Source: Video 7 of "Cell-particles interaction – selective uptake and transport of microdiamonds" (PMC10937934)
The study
The authors add 1 µm particles, either diamond (microdiamonds) or polystyrene latex beads, to cultured mouse embryonic fibroblasts (MEF 3T3) and use live and fixed-cell microscopy to study how the cells interact with them and which motor proteins and cytoskeletal components may be involved.

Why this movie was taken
It is the live-cell recording with latex beads, without the myosin-II inhibitor Blebbistatin as far as the caption indicates. The grey image is transmitted light showing the cell; green is the fluorescence of the carboxylate-modified latex beads. The paper also uses green for an actin label (EGFP-F-tractin) in some live cells; whether this cell carries it is not stated. Beads sediment from the medium onto the glass-bottom dish, so some may be out of focus. Single panel, 40x oil objective, 37 °C and 5% CO2. The printed clock runs from 0 to 240 min over 49 frames, about 5 min apart. Scale bar 10 µm.

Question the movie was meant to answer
How, if at all, does a fibroblast interact with latex beads in its surroundings over several hours?

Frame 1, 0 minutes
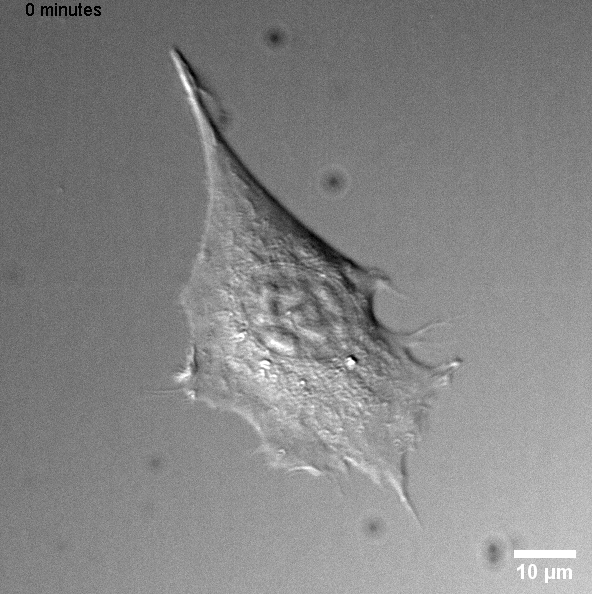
A single mouse fibroblast sits alone on glass, well spread and polarised, before any clear contact with a bead. Fibroblasts crawl by polymerising actin at a protruding front, gripping the substrate through integrin adhesions, and pulling up the rear with actomyosin contraction. The same machinery could carry a bead bound to the surface rearward with the actin flow, or wrap membrane around it for uptake. The experiment asks which of these, if any, happens with 1 µm carboxylated latex, with myosin II presumably active since no Blebbistatin is mentioned.

The cell is under tension: its flanks curve inward between anchored points, and one end tapers into a long, narrow process that is probably a trailing tail. The opposite end is broad, with small ruffles and thin spikes that could be filopodia or retraction fibres, so the direction of travel is still a guess. The nucleus, with dense bodies that are probably nucleoli, lies mid-cell amid granular cytoplasm. The few refractile granules there are probably vesicles or lipid droplets, as none shows bead fluorescence.

Blurred dark spots around the cell carry no fluorescence, so they cannot be counted as beads. No bead fluorescence is evident yet, so neither binding nor uptake can be claimed.

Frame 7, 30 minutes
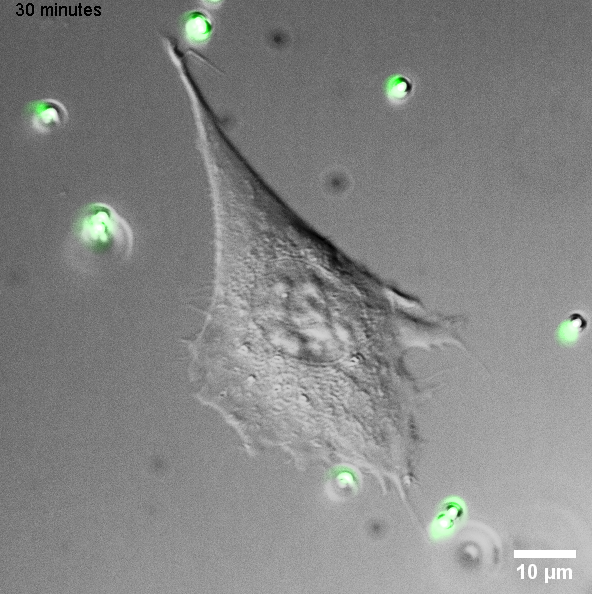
The fibroblast keeps remodelling its edge while the first beads arrive, but nothing yet shows it capturing one. On the flank beside the nucleus, thin spikes give way to a fin-like protrusion that repeatedly extends and reshapes, probably through local actin assembly and adhesion turnover. The opposite flank draws in and leaves short fine fibres, consistent with contraction pulling membrane off old adhesions. The long process stays anchored, so the cell has reshaped more than it has travelled.

Beads enter from 10 minutes, and most change position between frames. In several sharp beads the fluorescence lies well off the transmitted-light image, as expected if they move between exposures, so these are probably still drifting freely; the fluorescent crescent beside a blurred bead is more likely a focus effect. One bead or small clump lingers beside the tail tip, and others sit near the broad end and its trailing spike at 25 and 30 minutes. Weak tethering or simple settling could explain this.

The blurred dark spots stay put without fluorescence, so they are probably optical dirt, not sedimenting beads.

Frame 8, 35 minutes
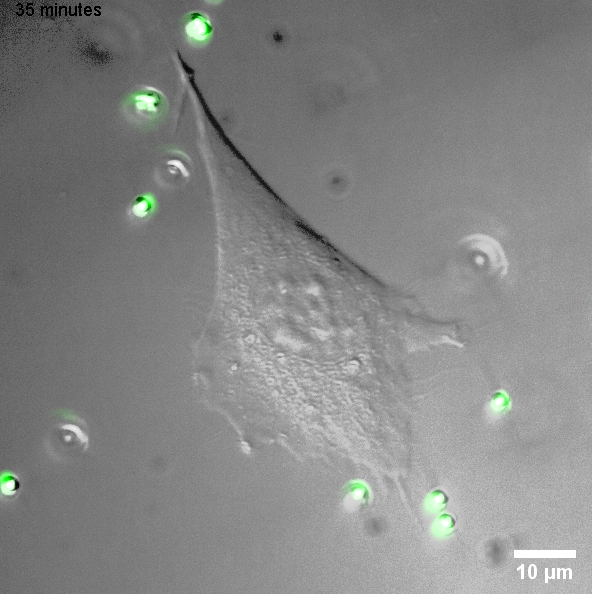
The fibroblast is pulling in the end of its long process: the tip has withdrawn about 3 µm along its own axis while the broad end and the fin stay nearly in place. Actomyosin tension overcoming the outermost adhesions would probably produce this. A fine side branch near the tip has disappeared and another now lies on the opposite side, so this end is still being remodelled.

The bead beside the tip stayed put as the process withdrew, so it was not firmly coupled to the cell; it has probably settled on the glass. The bead near the broad end and one of the pair by the spike each shifted a few micrometres, suggesting loose association at most. A newly arrived bead lies close to the end of a faint fibre from the fin, making it a contact candidate. The weaker nuclear outline probably reflects uneven illumination, as the bead beside the tip is as sharp as before.

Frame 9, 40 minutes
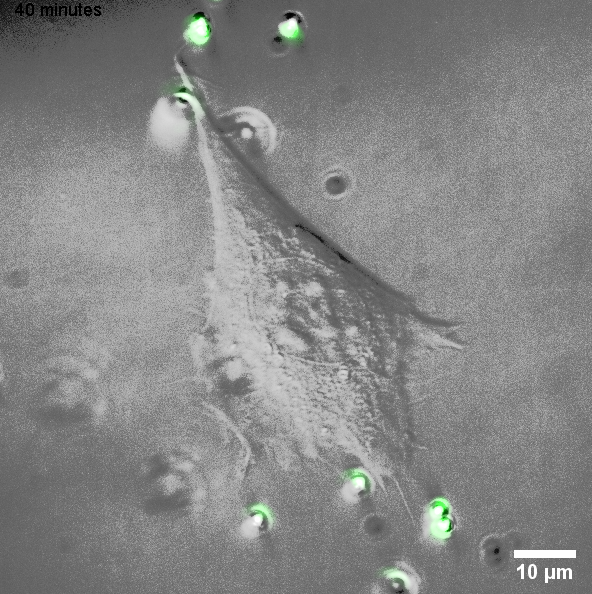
The fibroblast holds its stretched shape while beads move around it, and one now overlaps its long process for the first time. The process tip has stayed within about 1 µm of its previous position, so withdrawal has slowed or paused, probably because the remaining adhesions balance contractile tension. The fin's far end also holds, but its web looks thinner and more forked, consistent with local edge retraction, although the change in image contrast makes thin membrane hard to judge.

The bead over the process just behind the tip may have made contact, but it is blurred and could be drifting above the membrane; only staying there or moving with the cell would indicate binding. The contact candidate beyond the fin has gone from its site without a visible pull on the cell, which argues against firm attachment. The pair beside the spike now touch each other and remain nearby, while the bead at the broad end has shifted only about 1 µm toward the cell, compatible with weak tethering or settling. Uptake is not evident.

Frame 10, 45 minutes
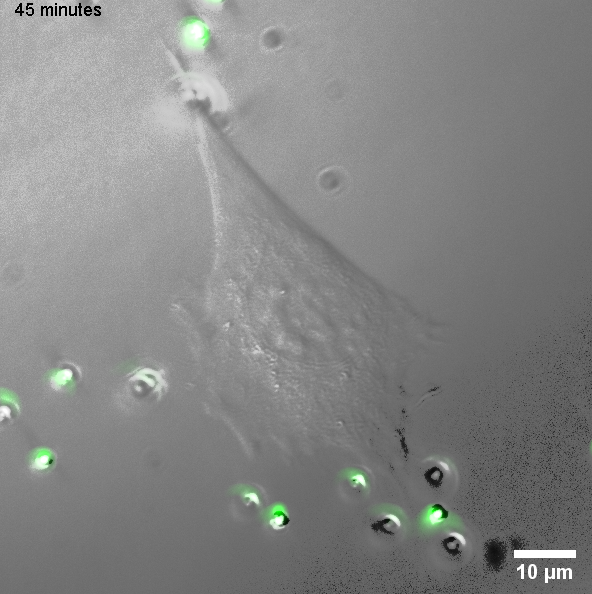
The fibroblast is protruding again at more than one edge, so its long process is not committed to retraction. The tip now reaches roughly 3 µm beyond its 40-minute position, and on the flank beside the nucleus opposite the fin, a thin, bright-edged flap projects about 4 µm outward. Local actin polymerisation probably drives both, the flap resembling a small ruffle or lamellipodium. Meanwhile the fin's forked end has shortened by about 2 µm, although faded contrast exaggerates its loss. The cell is redistributing its edge rather than migrating.

Many more beads have appeared, both beyond the broad end and well away from the cell, which points to sedimentation rather than recruitment. A refractile object still overlaps the process, but its fluorescence is now almost absent, so it may not be the same bead. The pair by the spike has come apart, while the beads near the tip and broad end stayed in place as the tip moved. None is clearly bound or internalised.

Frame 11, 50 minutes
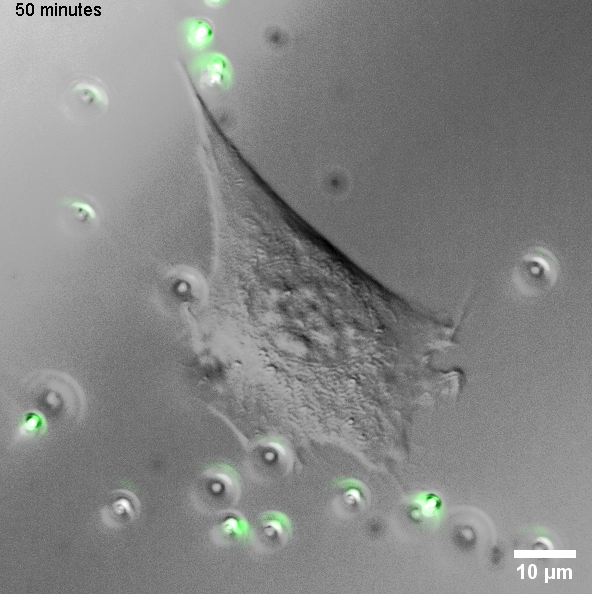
The fibroblast is ruffling along its fin while its long process pulls back again. The fin now carries a curled, thick-edged lobe about 4 µm beyond the edge visible at 45 minutes, beside a second corner ending in a thin spike. The curl suggests actin-driven membrane that is lifting rather than adhering firmly, although poor contrast in the previous frame makes its growth uncertain. On the opposite flank, the thin flap persists but has not advanced.

The process tip has withdrawn about 4 µm, so its extension at 45 minutes was transient and my claim that this end is not committed to retraction was premature.

The object overlapping the process has gone, and a fluorescent bead now lies just beside the tip; if it is the same one, it did not follow the membrane inward. New beads overlap the flap and the broad end's spike, but others lie far from the cell, consistent with continued settling. Contact is plausible at both sites; binding or uptake is not shown.

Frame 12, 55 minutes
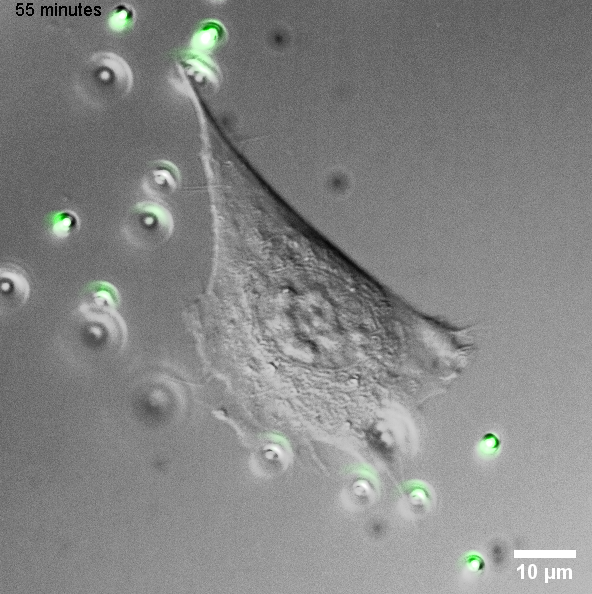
The fibroblast has turned its curled, forked fin into a fan: the roughly 5 µm notch between its two corners is filled, the curled lobe is gone, and short spikes now fringe the edge. Actin-driven protrusion, bundled into filopodia at the rim, probably spread the membrane here, with the ruffle folding back or flattening into it. The process tip has barely moved, so its withdrawal has paused.

The bead beside that tip, perhaps a small clump, has shifted about 2 µm and now overlaps it. It moved toward a stationary tip, so drift or capture by membrane are both possible. Fine fibres cross the process's flank and end near another bead, but sharper focus may simply reveal them, and contact is unproven.

The bead over the opposite flap has gone while the flap remains, arguing against stable binding there. The one at the broad end's spike, and its neighbour along the margin, each shift only 2–3 µm. Freely diffusing 1 µm beads would usually wander much farther in 5 minutes, so these two are candidates for loose attachment to the cell or glass. Many others have disappeared or been replaced, so free drift still dominates.

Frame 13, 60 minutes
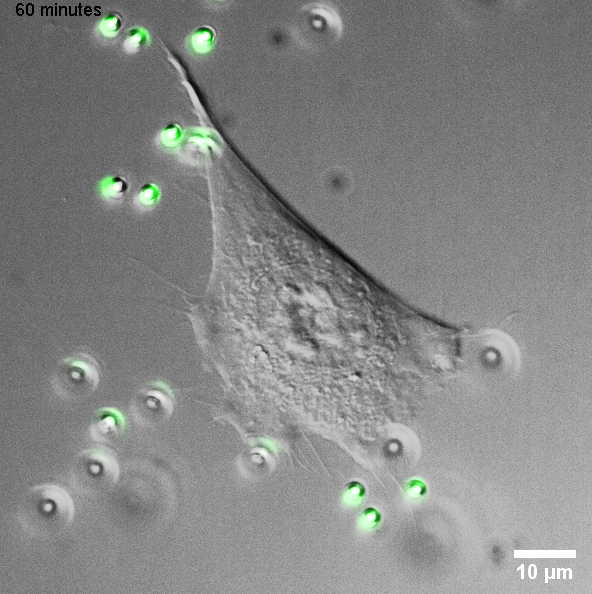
The fibroblast extends its long process again: the tip advances about 5 µm and thins to a fine point, probably as actin polymerisation outpaces contraction there. The fan opposite the flap has given up about 2 µm of its edge and much of its fringe of spikes, so protrusion has again shifted between ends. Fine fibres now reach about 10 µm from the flap; they could be filopodia probing outward, or older retraction fibres revealed by sharper focus.

A bead clump like the one over the tip at 55 minutes now lies about 12 µm closer to the cell body, on the process. If it is the same clump, it moved inward while the tip moved outward, as expected for a surface-bound load on rearward-flowing actin, but with frames 5 minutes apart drift or replacement is equally possible.

At the broad end, the spike bead and its neighbour along the margin stay within about 2 µm, strengthening the case for loose tethering or settling, while a third bead has newly arrived beside them. Uptake is not evident.

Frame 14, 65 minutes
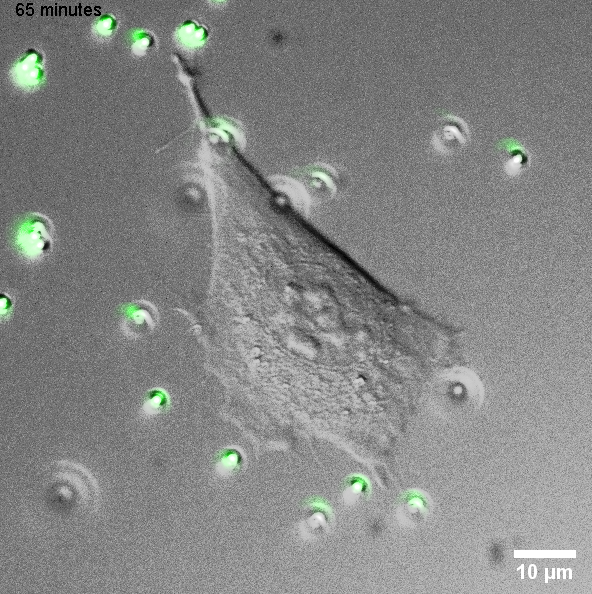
The fibroblast draws its long process back in: the fine point added by 60 minutes is gone, and the tip has withdrawn about 3 µm, ending blunter with a small knob. Actomyosin pull has probably regained the advantage over weak distal adhesions, bunching the membrane. Three beads around the former tip stay within about 2 µm and do not follow it, so they were not firmly coupled to it.

The long fibres from the flap are no longer visible; a short, curled strand remains, suggesting retraction, although reduced contrast may hide some. A new fine side branch, about 7 µm long, leaves the process and could be a filopodium or a retraction fibre.

If the blurred bead clump over the process is the same one, it has moved about 3 µm across to the opposite edge, not farther inward, which weakens the rearward-flow idea. At the broad end, the spike bead and its long-standing neighbour again stay within about 1–3 µm, while the newcomer has left. The first two therefore still look loosely held, to the cell or to the glass. No uptake is evident.

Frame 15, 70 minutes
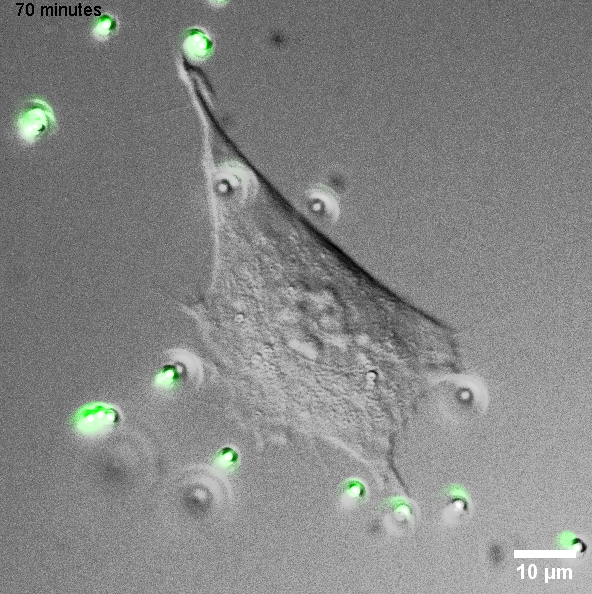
The fibroblast pauses the back-and-forth of its long process: the tip has moved less than 1 µm, so adhesion and contractile pull are probably balanced there. Membrane just behind it stays active, with a narrow flap about 7 µm long now alongside the shaft, possibly a small ruffle or a fold of slack left by withdrawal. The side branch has gone and a fainter fibre lies nearer the tip, consistent with turnover of filopodia or retraction fibres.

A bead clump beyond the tip has shifted about 2 µm and now touches it, so contact came from bead movement rather than cell extension.

The blurred bead over the process lies about 8 µm nearer the cell body. If it is the same one, the rearward-flow idea I weakened at 65 minutes regains some support, but its fluorescence is fainter and drift or replacement remains possible.

At the broad end, the flank draws in beside a sharper spike ending near a bead; no pull on the bead or uptake is evident.

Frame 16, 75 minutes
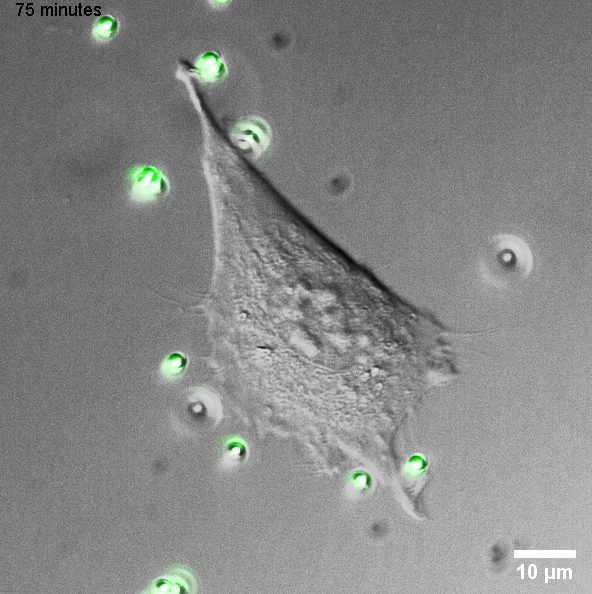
The fibroblast is now protruding most at its broad end, where the narrow spike has become a curled lobe reaching about 4 µm farther, and the neighbouring margin has pushed out a fringe of short spikes. Local actin assembly, with bundling into filopodia, probably drives this, although sharper focus helps reveal the fringe. Fine fibres up to about 10 µm long also show at both flanks; reappearance with focus means they need not be new.

The long process holds its length within about 1 µm. Its flap is gone, and a short projection from the tip now meets a bead clump, which has moved about 4 µm to lie beside it. Membrane may be gripping the clump, but passive drift into contact is equally possible.

The blurred bead over the process has gone from its site. If it is the one now at the process's edge, it moved about 9 µm outward, against rearward flow, so I again favour drift or replacement. At the broad end, one bead sits beside the lobe and another has come about 2 µm closer to the margin; neither is visibly engulfed.

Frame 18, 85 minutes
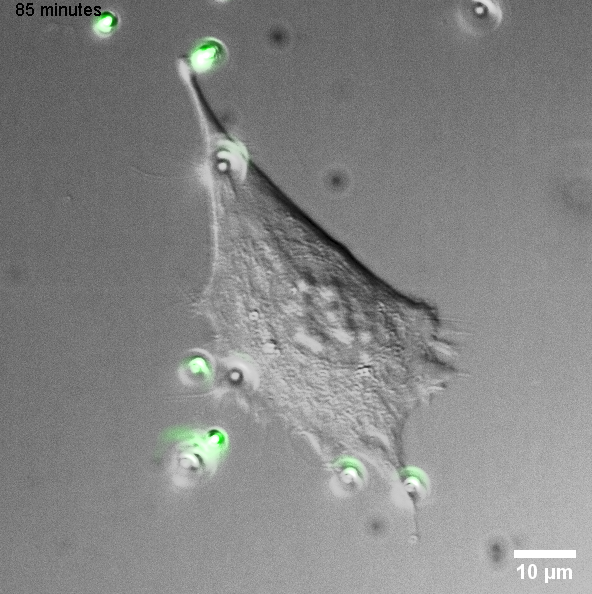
The fibroblast is folding its broad-end lobe back while probing with fine spikes elsewhere. The lobe first sprouts a fringe of short spikes, then shrinks to a blunt margin bearing a thin, knob-ended fibre. As the fibre reaches about 4 µm beyond the former lobe, it is probably a new filopodium rather than a retraction remnant. The fan gains parallel spikes, probably bundled actin, while the opposite flank's curled ruffle appears and disappears within 10 minutes.

Over the long process, a blurred bead probably moved about 5 µm onto the cell by 80 minutes, then stayed within about 1 µm. A bright flap with fine fibres has formed at the adjacent edge, so local ruffling near the bead is possible, but cause is unproven. Its pause suggests surface binding more than transport.

The clump stays beside the nearly stationary tip, although the projection touching it has gone. The bead beside the lobe shifted about 3 µm outward, against rearward flow. Uptake is not evident.

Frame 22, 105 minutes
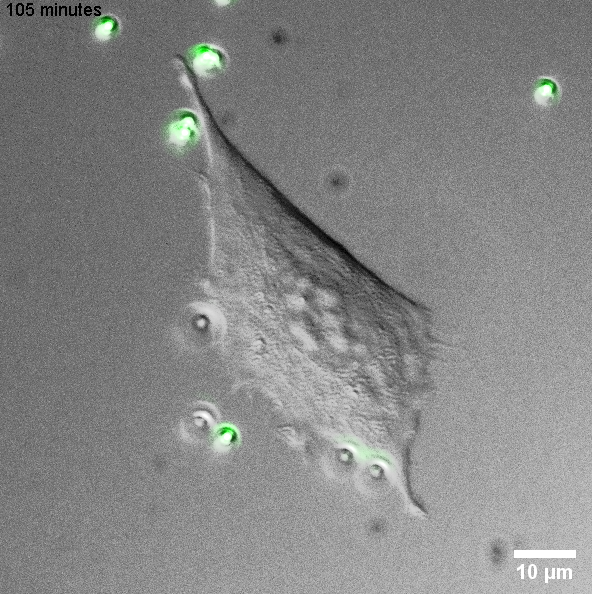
The fibroblast keeps probing without moving off, and one bead at its broad end now shows the most orderly movement so far. This bead shifts every 5 minutes from the spike along the cell margin, about 6 µm in all, slowing as it nears its neighbour. A membrane-bound bead carried by cortical actin flow could do this, but its path is mostly sideways and drift is not excluded. The neighbour moves about 4 µm inward only by 105 minutes and blurs while beads on the glass stay sharp, so it may have risen onto the cell.

The blurred bead over the process slips off its edge by 95 minutes, sharpens, then shifts toward the tip, so the surface binding I favoured at 85 minutes was not stable. By the flank, a spiky flap reaches toward a bead at 95 minutes, then withdraws without visibly pulling it in.

The broad-end spike shortens, re-extends, swings sideways and draws back, probably through alternating actin assembly and contraction. The fan loses most spikes. Uptake is not evident.

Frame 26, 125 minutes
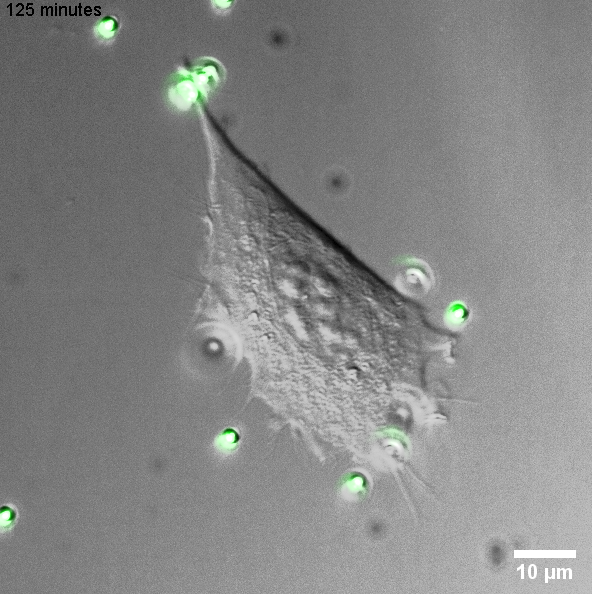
The fibroblast is dismantling its broad-end spike. The spike narrows by 115 minutes, and its membrane then withdraws about 8 µm, leaving fine strands radiating from a blunter margin. These are probably retraction fibres, left as actomyosin tension pulls membrane off old adhesions. At the corner where the long straight flank meets this end, an arm and fibre reach about 13 µm by 120 minutes, then shrink to a curled stub, so protrusion there is again short-lived.

At 110 minutes both spike beads are sharp and one lies outside the margin, so my case at 105 minutes for a bead climbing the cell was too strong. The other bead now overlaps the margin and has stayed within about 4 µm since 110 minutes. It blurs while its neighbour stays sharp, so it may rest on the upper surface.

Two bead clumps meet at the process tip, separate by about 12 µm, then meet again by 120 minutes. If they are the same clumps, this shuttling argues against steady rearward transport. Uptake is not evident.

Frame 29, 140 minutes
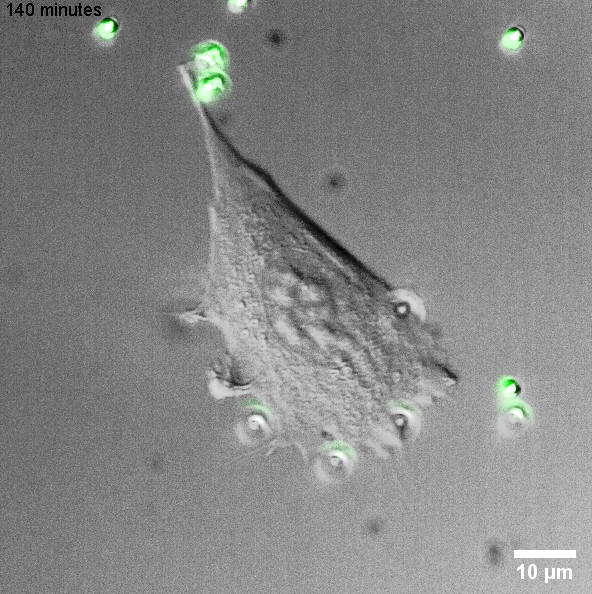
The fibroblast now has beads converging on its broad end, the best sign yet of cell-linked movement. The bead already overlapping the margin shifts inward by about 4 µm over 15 minutes, while two neighbours each end about 5 µm from their start, at the edge. The three approach from different directions as a distant bead stays still, so a uniform current or stage drift is unlikely. Membrane capture followed by slow actomyosin-driven cortical flow is plausible, though random encounters remain possible.

Another bead reaches the straight flank by 130 minutes, pauses, then slides about 7 µm along it toward the broad end; this sideways path does not fit simple rearward flow.

The margin here fills in between its strands at 130 minutes, then scallops inward, probably as contraction overtakes protrusion. By 140 minutes the concave flank, across the cell from the old fan, carries a separate thin arm, and a curled ruffle stands at its corner with the broad end.

At the nearly stationary process tip, the clumps cover the membrane until 135 minutes, then lie beside it, so prolonged contact did not become engulfment. Uptake is not evident elsewhere.

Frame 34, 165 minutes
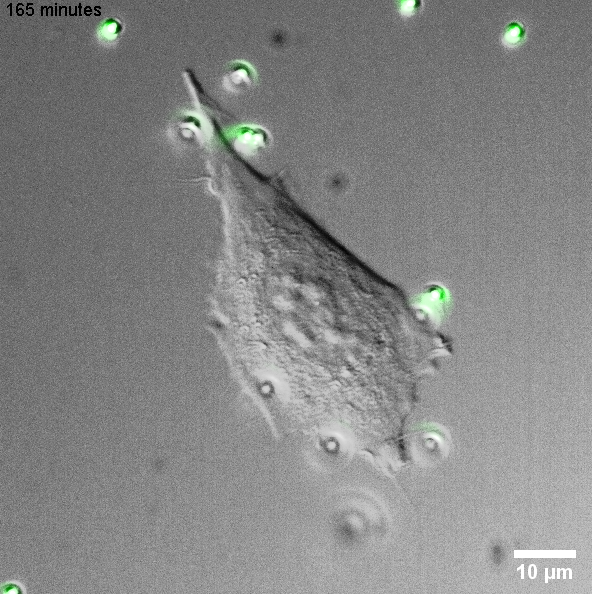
The fibroblast now appears to carry a bead on its upper surface, its most persistent bead contact so far. The bead nearest the concave flank's corner moves about 5 µm inward by 145 minutes, then stays over the cell within about 3 µm to 165 minutes. It blurs and loses visible fluorescence while beads on the glass stay bright, so it has probably risen out of focus onto the membrane. One quick inward step followed by a halt suggests capture more than continuous rearward transport; uptake is not shown.

Its neighbour stays at the margin and shifts about 2 µm inward by 165 minutes, also dimming. The third bead moves outward and ends outside the cell, so my 140-minute idea of shared convergence was too broad. The bead that slid along the straight flank, or one like it, remains at that edge in most frames, still without being drawn in.

Near the third bead, an arm extends roughly 10 µm by 150 minutes, holds, then withdraws by 165 minutes. The ruffle at the concave flank's corner has gone and the edge there straightens, probably under contraction. Beads keep rearranging around the nearly stationary process tip.

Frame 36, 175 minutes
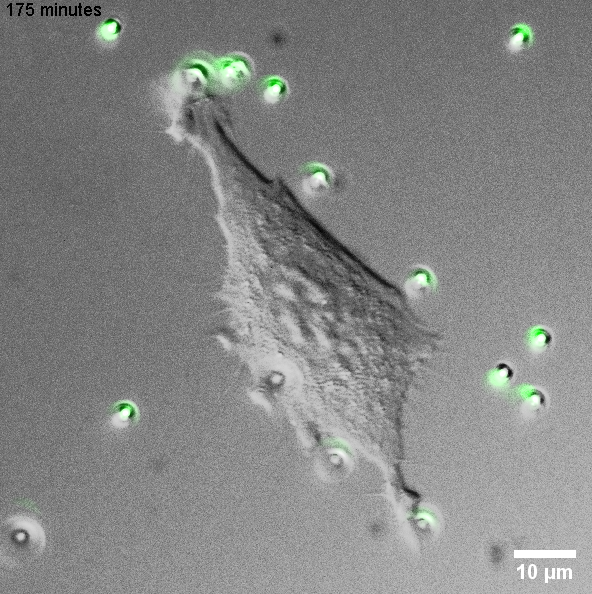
The fibroblast re-extends the broad-end arm it had withdrawn by 165 minutes, now by about 13 µm, faster in the first 5 minutes than the second. Renewed actin polymerisation probably drives it, while the adjacent margin draws in and leaves the broad end tapered.

The bead outside this arm shifts outward in step with it, by about 9 and then 4 µm, and stays beside its tip. If it is the same bead, the advancing membrane may be pushing or holding it, the reverse of rearward carriage; drift remains possible.

The bead over the cell near the concave flank's corner moves only about 2 µm inward as the nearby edge retracts, which supports surface attachment. Its neighbour moves about 3 µm back out to the margin and regains some fluorescence, so its earlier inward shift was not sustained.

The process first sprouts a pointed side branch, then its slender tip gives way to a broader, blurred one among beads, probably membrane lifting or ruffling. Covering beads obscure it, and uptake is not shown.

